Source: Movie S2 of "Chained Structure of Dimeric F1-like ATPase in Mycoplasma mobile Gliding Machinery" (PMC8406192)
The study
M. mobile, a fish-pathogenic bacterium, glides on surfaces using ATP. Inside the cell are chains of repeating particles whose proteins include homologues of the F1-ATPase alpha and beta subunits. The authors isolate particles from detergent-treated cells (a gliding-competent gli521 mutant strain) and study their structure by electron microscopy and high-speed atomic force microscopy (HS-AFM).

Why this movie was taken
To view single isolated particles in liquid, since electron microscopy uses dried, stained samples. The purified complex lies on mica in buffer (Tris-HCl, KCl, MgCl2; no ATP listed) at 24-27 °C and is scanned line by line by a probe. There is no fluorescence: colour reports height, dark low and bright high. The authors sorted particles into two appearances; this movie shows one of them, "pattern II". Single panel, 70 by 70 nm, 56 by 56 scan pixels (1.25 nm each), 100 ms per frame, clock 0.0 to 2.0 s, played at 10 frames per second.

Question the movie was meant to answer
What surface shape does the isolated complex have in liquid, and does it change over the recording?

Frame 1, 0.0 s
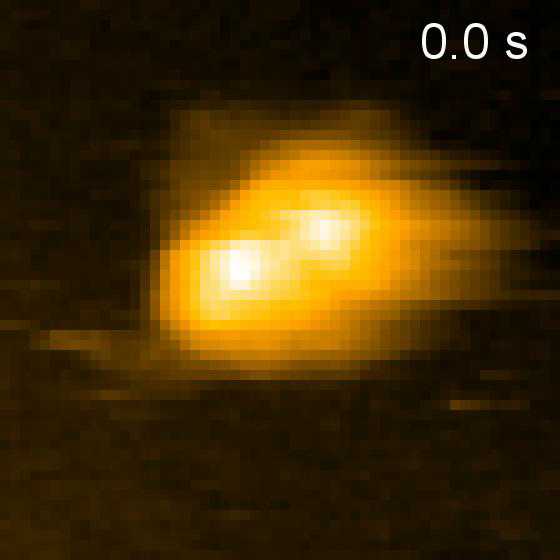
Mycoplasma mobile glides by pulling itself along surfaces with leg-like proteins. In other work, Gli349 legs bind sialylated sugars on the surface and Gli521 transmits force to them, while chains of particles inside the cell are thought to hydrolyse ATP as the motor (PMC8262943). These particles contain homologues of the F1-ATPase alpha and beta subunits, which in classical F1 alternate in a ring whose shape changes with each catalytic cycle. Here one particle has been taken out of its chain, membrane and leg connections and left hydrated on mica, so the probe tests the surface shape of the complex itself and whether it holds. With no ATP listed, sustained powered cycling is not expected, so any movement would more likely be thermal, or caused by adsorption or the probe.

At this moment the complex is attached and bilobed: two high domains, about 12 nm apart, rise from one continuous body with a shallow saddle between them. Particles in living cells also show two height peaks, 10 nm apart (PMC8262943), and the complex was later solved as a dimer of F1-like ATPases (PMC11864180), so each lobe probably marks one F1-like unit, though subunits are not resolved. A lobe need not be the whole unit: in another recording of this study the two peaks come off one at a time and leave a flat body behind. The lobe nearer the steep edge stands slightly higher, perhaps because the complex lies tilted. Two faint low bumps lie along one long flank. The end opposite the steep edge fades out gradually; this may be lower protein, but probe lag along the scan lines can also stretch it, so the overall length is uncertain.

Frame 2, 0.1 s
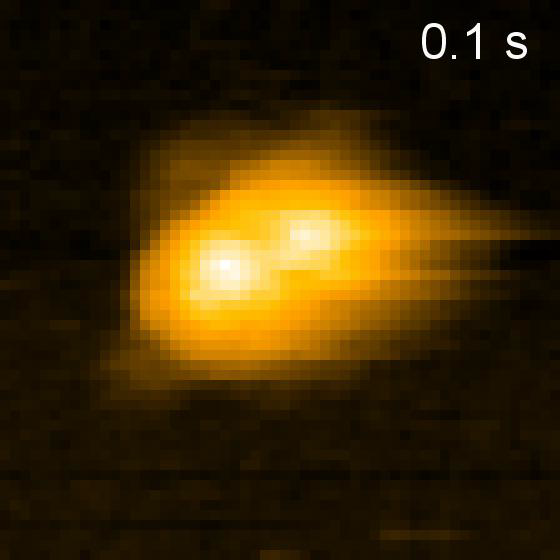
The complex holds its two-lobed architecture and moves as a unit. Both high domains, and the steep edge beside the taller one, shift together by about 2 nm toward that edge, while the lobes stay 11-12 nm apart. Had one lobe swung or opened relative to the other, their spacing should have changed, but any difference here is within about one 1.25 nm scan pixel. The two probable F1-like assemblies therefore seem firmly coupled over 100 ms, even without their chain or membrane.

The shared shift probably reflects the weakly held particle sliding on mica, nudged by thermal motion or the probe, or drift of the stage; bare mica offers no landmark to separate these. It is no sign of a power stroke. The saddle looks slightly more distinct and the farther lobe a little lower, but such small differences in one frame could be noise. The gradual flank breaks into line-by-line streaks that differ from before, so much of its far end is probably probe lag rather than protein.

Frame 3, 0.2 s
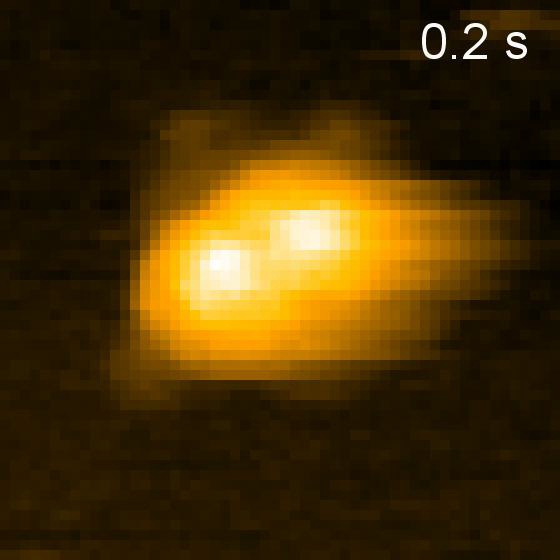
The complex stays put and keeps its shape over this interval. Both lobes remain within about one sampling step (1.25 nm) of their previous positions and 11-12 nm apart, so the earlier 2 nm shift did not continue as a steady slide. The farther lobe is again nearly as high as its partner, so the dip noted at 0.1 s was probably noise, or at most a small reversible wobble, rather than a lasting change in one F1-like unit.

A low skirt surrounds the lobes, and along one long flank it carries two faint bumps separated by a notch. Both were there at 0.0 and 0.1 s and shifted with the rest of the particle, so they are probably lower-lying protein attached to the complex, though a blunt probe could also produce such a fringe. In the later cryo-EM structure, molecules of the glycolytic enzyme phosphoglycerate kinase protrude sideways from the ATPase dimer (PMC11864180), which makes that enzyme a candidate. The gradual flank's streaks rearrange again while the lobes hold still, which further supports probe lag there.

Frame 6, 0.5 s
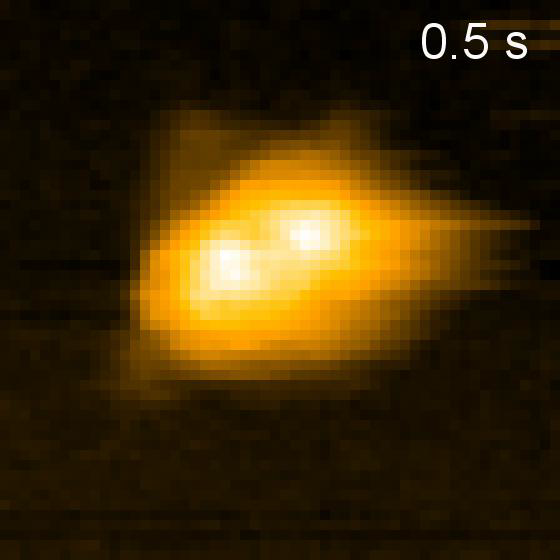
The complex stays two-lobed for another 0.3 s, but its summits now sit slightly closer, so the probable pair of F1-like units holds together while its upper surface may be shifting a little. The spacing goes from 11-12 nm in the first scans to about 10 nm at 0.4 and 0.5 s. This is only about 1 nm, roughly one sampling step, on rounded tops, so it is too little to call a closing movement. The particle as a whole edges back by about 0.5 nm toward where it lay at 0.0 s, and since the body and low features move together, this is sliding or stage drift rather than a change of form. The farther lobe dips at 0.4 s and at 0.5 s is as high as its partner. It may be a little more compliant or less firmly seated, but probe noise could do the same, and without ATP listed there is no reason to read it as a catalytic step.

The two faint bumps along the long flank persist at the same places on the particle, as does a low projection at the base of the steep edge. Their persistence makes lower-lying protein more likely than random noise, although a fixed probe shape would also repeat.

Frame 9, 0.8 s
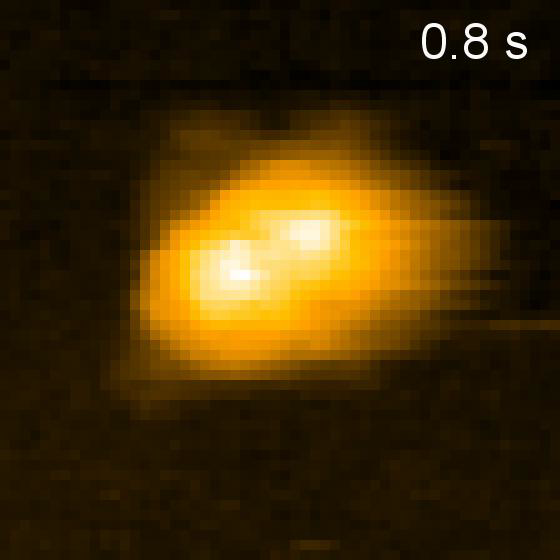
The complex does not visibly change conformation over these 0.3 s. Both lobes persist, 10-11 nm apart, with a shallow saddle between them, so the slight narrowing seen by 0.5 s has not developed into a closing movement. The taller lobe's summit ends about one scan pixel nearer the saddle, making the line through the two peaks look slightly turned. The steep edge and outer body do not turn with it, so this is better explained by noise across a rounded summit than by rotation of an F1-like assembly.

The farther lobe stays nearly as high as its partner and is only slightly lower at 0.8 s, which adds little support for my suggestion that it is more compliant. The two faint bumps and the low basal projection remain, consistent with fixed, lower-lying protein, although a constant probe shape is still possible. Without ATP listed, this stability probably reflects the resting architecture of the complex; it cannot tell us how the complex would move while hydrolysing ATP.

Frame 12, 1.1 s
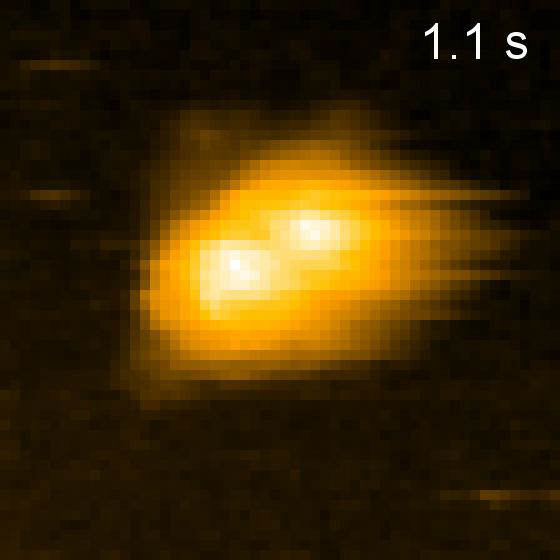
The complex keeps its two-lobed form: more than a second into the recording, two high domains still rise from one body. Their summits have stayed about 10 nm apart since 0.3 s, a little closer than the 11-12 nm of the first scans. The line through the two summits swings back at 0.9 s and then turns partway again by 1.0 and 1.1 s, without the outer body following. Such wavering fits noise on rounded tops better than rotation of an F1-like unit. The farther lobe is essentially as high as its partner at 0.9 s, then slightly lower again, so my suggestion that it is more compliant remains weak. The whole particle goes on edging back toward its first position, by about 1 nm in total since 0.1 s, as slow drift would make it do.

The saddle looks a little deeper at 1.1 s, but the lobes have not clearly moved apart. The taller lobe also carries a small shoulder on its side away from the saddle, which its partner lacks; it was present in the earlier scans too. This could be uneven protein relief on one probable F1-like unit, though it is only a few nanometres wide. The paired architecture therefore appears stable without ATP listed. The later cryo-EM structure shows the two ATPases joined by GliD bridges and by contacts from the beta subunits' N-terminal regions (PMC11864180), which could provide this firmness.

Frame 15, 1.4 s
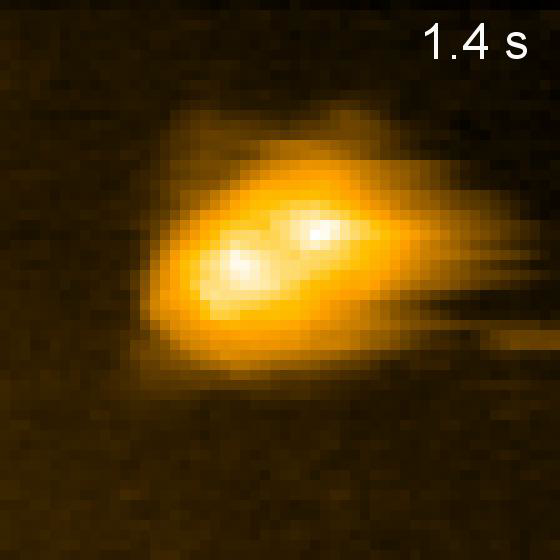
The complex holds its paired architecture for another 0.3 s. The two probable F1-like units stay about 10-10.5 nm apart across the saddle, with neither opening nor closing. Their relative height is less fixed: the farther lobe matches its partner at 1.2 s and is level or slightly higher at 1.4 s, although its partner has been the higher one in most scans. A fixed tilt alone would not give such reversals, so scan noise or slight rocking probably adds to any real difference between the two tops. The particle continues its slow drift, a fraction of a nanometre per interval, with lobes, body and low features moving together.

The shoulder on the lobe beside the steep edge persists through every scan, which strengthens the case for real relief there, although a fixed probe shape could also repeat it. The low basal projection stands out at 1.2 s and then returns to about its usual strength against an uneven background, so this one-scan rise is not evidence that a piece of protein moved or was lost. The two bumps along the long flank remain.

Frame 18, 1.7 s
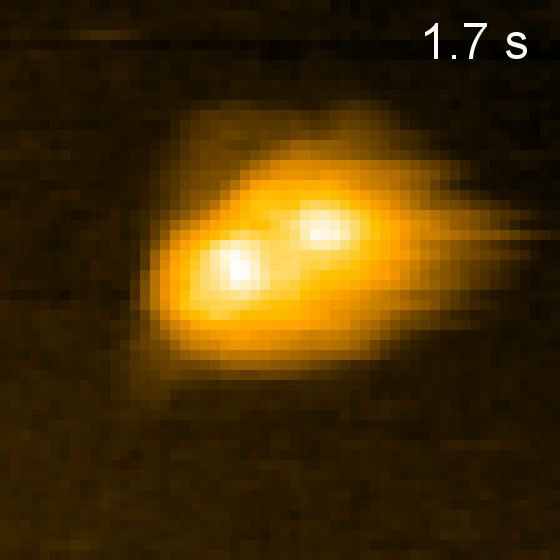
The complex stays paired, but its two summits move slightly apart in this interval. They are about 10 nm apart at 1.5 s, as they have been since 0.3 s, then about 12 nm at 1.6 s and 11-12 nm at 1.7 s. The lobe beside the steep edge steps outward and the farther lobe steps the other way, while the outer body keeps its size and only continues its slow drift. The change is about 1.4 nm, little more than one sampling step, and returns the spacing to what it was in the first scans. It could be a small thermal shift of protein on top of the two probable F1-like units, or a change at the probe apex. Nothing here ties it to catalysis: no ATP is listed, and even with ATP each beta subunit turns over at most 0.18 times per second (PMC11864180). Nucleotide retained through purification, seen in that structure, keeps a single slow step from being ruled out. The farther lobe's height varies as before: slightly lower at 1.5 s, level at 1.6 s and slightly lower again at 1.7 s.

The low projection at the base of the steep edge and the shoulder remain, as do the two faint bumps, though the notch between them is shallower at 1.7 s. This could be a flexible low piece of protein or noise near the base.

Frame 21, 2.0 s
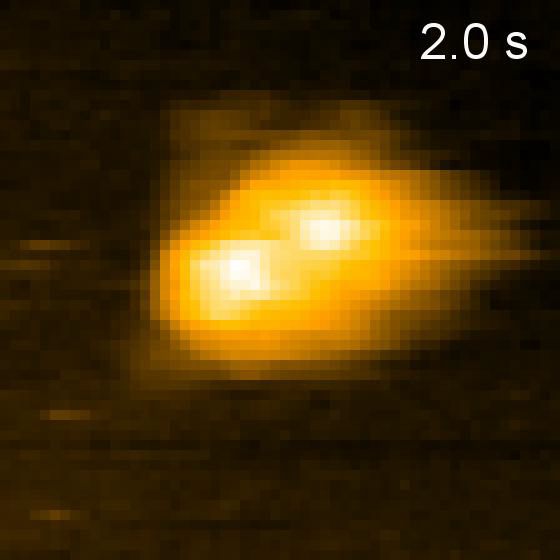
The complex ends the recording as two probable F1-like units side by side on one body, close to the form in which it began. The wider summit spacing reached at 1.6 s holds: 11.5-12 nm from 1.8 to 2.0 s, matching the first scans, so the separation was not a one-scan flicker. The 10 nm spacing in between was therefore a lasting but very small and reversible difference, about 1 nm, rather than random scatter about one value. The steep edge moves a further fraction of a nanometre by 2.0 s; this belongs to the drift of the whole particle, which has nearly brought it back to its first position, and is not compaction. The farther lobe remains slightly lower than its partner. The shoulder, the two flank bumps and the basal projection all remain, while the notch between the bumps stays shallower than in mid-recording.

This particle therefore keeps a stable paired architecture in liquid for 2 s, probably through firm contacts between its halves, with small adjustments at its top. With no ATP listed, that describes a largely resting state. Individual subunits are unresolved, and faster or sub-nanometre motions could be missed, so it neither shows nor excludes ATP-driven shape changes during gliding.

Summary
Mycoplasma mobile* glides using ATP. In other work, Gli521 transmits force to surface-binding Gli349 legs, and internal chains of F1-ATPase-like particles are thought to act as the motor. Here one such particle sits on mica with no ATP listed, so the movie probes its architecture largely at rest. From 0.0 s the complex has two high domains about 12 nm apart, joined by a shallow saddle. The same particles in living cells show two peaks 10 nm apart (PMC8262943), and the complex was later solved as a dimer of F1-like ATPases (PMC11864180), so each lobe probably marks one unit. Between 0.0 and 0.1 s the whole particle shifts by about 2 nm. It then creeps back steadily, at about 1.2 nm per second, and has nearly returned by 2.0 s. A different particle, in the pattern I movie, creeps the same way by about 1.5 nm in 2 s, so stage drift best explains the return. The summits are 11-12 nm apart at first, about 10 nm from 0.3 to 1.5 s, and 11.5-12 nm again from 1.6 s to the end. Relative lobe height fluctuates. The halves remain firmly coupled, consistent with the GliD bridges and beta-subunit contacts seen by cryo-EM.

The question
The complex has a bilobed surface in liquid: two peaks on one elongated body, present throughout. It shows no large or lasting change of shape. The summits do step apart by about 1-1.4 nm at 1.6 s and stay there, but this is only about one sampling step and returns them to their first spacing. The movie answers the question partly. The two-lobed shape and its stability over 2 s are clear for this particle. Subunits are unresolved, the graded flank is at least partly probe lag, and small or fast motions could be missed. The height display appears rescaled in each scan, so a change in overall height could not be seen. One particle without listed ATP cannot show how the complex behaves while hydrolysing ATP; even with ATP, at most 0.18 turnovers per second per beta subunit (PMC11864180) would give few events in 2 s.

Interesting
First, two faint bumps, 17-18 nm apart, lie along one long flank beside the lobes from 0.0 s and travel with the particle. They are probably protein: the pattern I particle lacks them, and the authors mark similar fluctuating protrusions in another movie. Phosphoglycerate kinase, which protrudes sideways from the dimer and may join chains into sheets (PMC11864180), is a good candidate; confidence is moderate. Labelling or removing that enzyme would test this. The basal projection is less certain, because a low tail sits on the same side in the pattern I movie, as a fixed probe shape would give.

Second, what are the peaks? In the peak-shedding movie one peak disappears by 1.5 s and the other by 6.9 s, while a flat body of nearly unchanged outline stays. Each lobe may therefore be detachable protein on top of an F1-like unit rather than the whole unit. The lobe beside the steep edge also has a persistent shoulder that its partner lacks; cryo-EM finds the small subunit GliE on only one of the two ATPases, so some asymmetry is expected, but confidence in any link is low. Comparing simulated probe images of the cryo-EM structure with many particles would test both ideas.

Third, the step at 1.6 s moves the two summits in opposite directions while the outline holds. I am moderately confident that it occurred, but not in its cause: thermal rearrangement or a probe change are both possible. Longer recordings with a fixed surface marker, with ATP, ADP or a non-hydrolysable analogue, could separate drift, probe changes and nucleotide-dependent movement.

